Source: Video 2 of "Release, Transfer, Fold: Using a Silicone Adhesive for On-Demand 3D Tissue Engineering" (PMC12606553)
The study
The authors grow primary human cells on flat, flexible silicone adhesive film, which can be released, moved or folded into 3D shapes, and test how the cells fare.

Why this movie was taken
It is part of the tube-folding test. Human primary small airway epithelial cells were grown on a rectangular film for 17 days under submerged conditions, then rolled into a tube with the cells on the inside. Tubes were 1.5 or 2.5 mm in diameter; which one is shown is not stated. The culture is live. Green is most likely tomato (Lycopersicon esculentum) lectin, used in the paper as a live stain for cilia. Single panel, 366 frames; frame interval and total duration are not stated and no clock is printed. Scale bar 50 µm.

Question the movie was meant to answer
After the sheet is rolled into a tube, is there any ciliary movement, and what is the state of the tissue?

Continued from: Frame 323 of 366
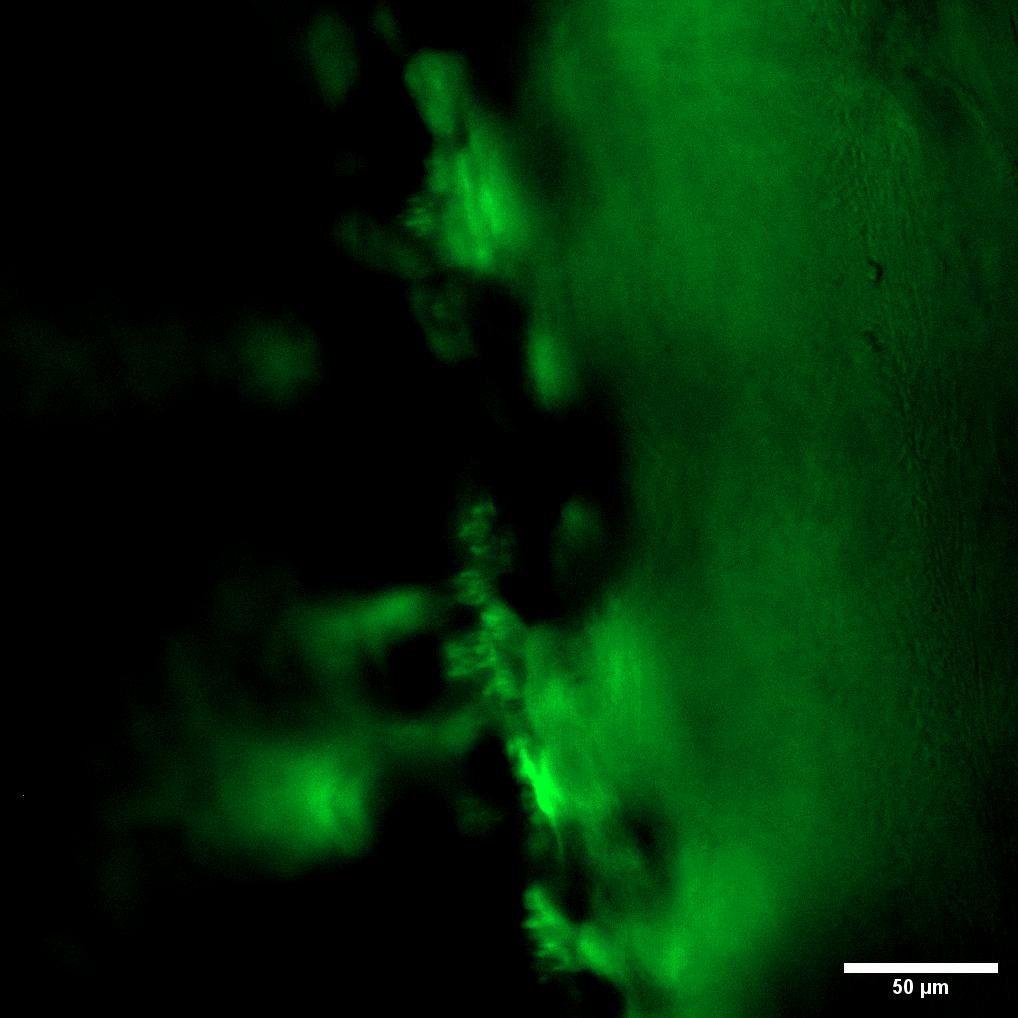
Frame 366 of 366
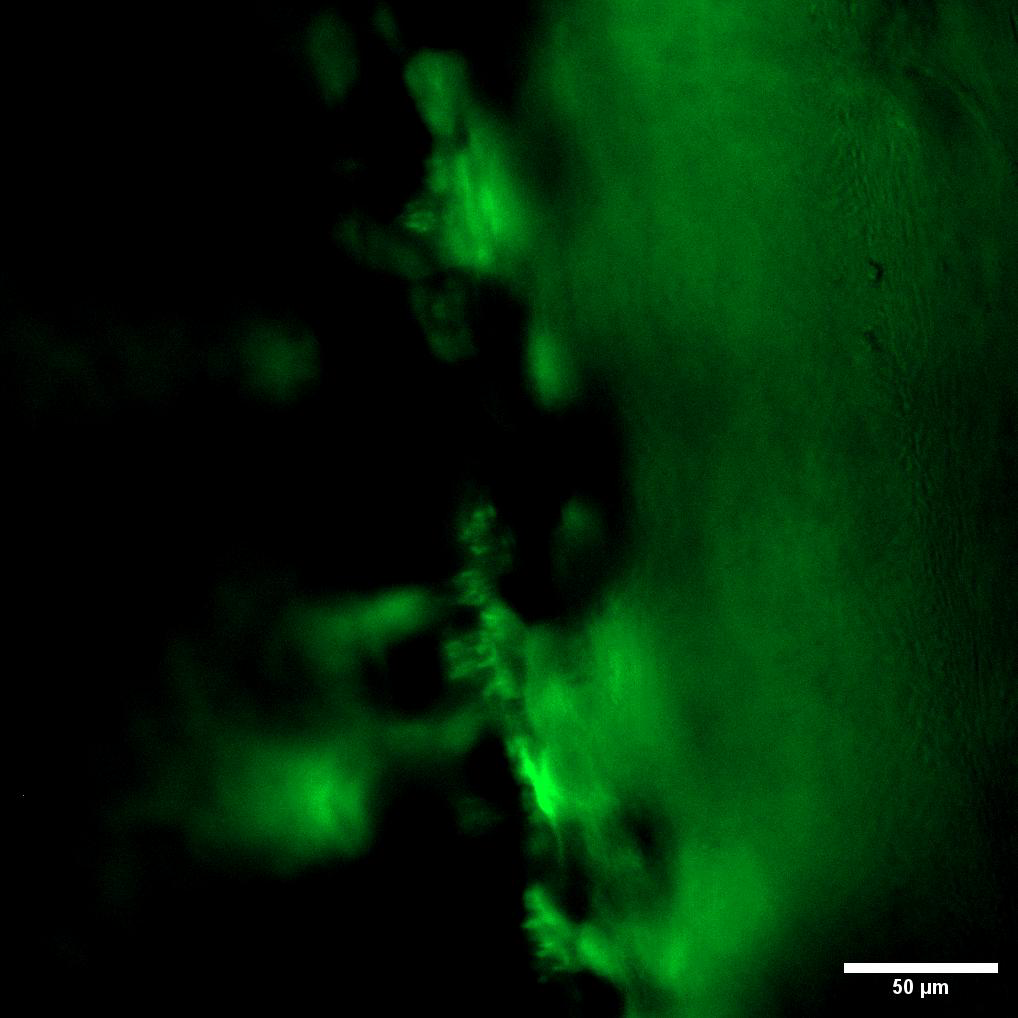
The ciliated cells are still beating when the movie ends, most of them a little more slowly than at the start. The tuft on the upper cluster takes about 9.9 frames per beat against 9.3 in the first frames, and the lower part of the strip beside the hole about 9.2 against 8. The tufts at the lowest part of the lining beat too, with one group as fast as 5.7 frames per beat and not slowing. The luminal masses and gaps stay put.

The movie therefore supports ciliary movement after rolling. Some 20 to 70 repeated strokes per site, each site at its own tempo, are best explained by dynein-driven beating, which means cells at these sites are supplying ATP; passive shaking cannot account for the set, though it may add movement locally. The tissue looks patchy, with active sites in an interrupted lining and little coordination between them. Without a view of the sheet before rolling, the gaps cannot be blamed on folding; incomplete differentiation under submerged culture, earlier cell loss or uneven staining could also contribute. Whether the cilia move fluid or mucus usefully remains untested.

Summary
Multiciliated airway cells bend their motile cilia with ATP-powered axonemal dynein, and in intact airway this moves the mucus that secretory cells release. In this rolled epithelium, cilia beat at several luminal sites: a tuft about 10 µm wide on the upper cell cluster, a strip of about 65 µm beside the rounded hole, the luminal fringe of the most strongly lectin-bound patch, the lowest part of the lining, and two faint out-of-focus bodies near the upper cluster. From frame 1 to frame 366 (real time unknown), each repeats its stroke about a fixed base, with its own period of about 5 to 17 frames, while cell bodies hold still. Neighbouring tufts differ, so they do not share one wave or one current. Most sites slow: 14 of 16 measured lengthen their beat between the first and last thirds, typically by 5–8% and by 12% in the lower part of the strip, while one quickens slightly and one is unchanged. No new site clearly joins in. The luminal masses stay within about 0.3 µm of their place and the gaps persist, with no visible repair, detachment or clearance. Lectin signal dims by about a third, probably by photobleaching, so fading of the luminal haze is not evidence of clearance.

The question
Largely answered for movement. Cilia beat after rolling: the strokes repeat some 20 to 70 times per site, and consecutive frames, such as 1–12 on the upper tuft, show the bristles sweep and return. Distinct tempos at neighbouring sites make passive shaking an inadequate explanation, so cells at these sites are supplying ATP. Beat frequency in hertz and fluid flow cannot be judged without a clock or tracers. Isolated human bronchial cells beat at about 8–11 Hz (PMC8469815); if these do the same, the movie probably lasts only several seconds. The tissue appears patchy: active sites in an interrupted lining, with material in the lumen, structurally stable throughout. Gaps may be bare film, unstained cells or out-of-focus folds. Without a view before rolling or a viability marker, the movie cannot show whether rolling damaged the tissue.

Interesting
1. Neighbouring tufts beat at different tempos (for example about 6.8, 8 and 11 frames per beat along the strip beside the hole, frames 1–93). In stained human trachea, nearby cells are mostly well coordinated (PMC7468155). Gaps may prevent hydrodynamic coupling, or cilia may lack common planar polarity. Confidence is high for the different tempos, low for the cause; tracer beads and basal-foot orientation, compared with unrolled sheets, would distinguish these.

2. Most sites slow by a few per cent, but unequally: about 12% in the lower part of the strip and 2% in the uppermost tuft (first versus last third). A changing frame interval alone would alter all sites equally. Another recording from the study shows a similar small slowing at most sites, so it may reflect imaging light, cooling on the stage or lectin binding; a related lectin lowers beat frequency by about 15% in mouse trachea (PMC7468155). Confidence is moderate for the slowing and low for its cause; timed recordings at fixed temperature with different light doses would test it.

3. The most strongly lectin-bound patch has a beating fringe over a still core, and its thin tail does not move (frames 1–366). The core could be mucus, glycocalyx or the cell surface beneath short-looking cilia. Confidence in the contrast is high, in its identity low; MUC5AC/MUC5B and acetylated tubulin staining at the same site would test it.

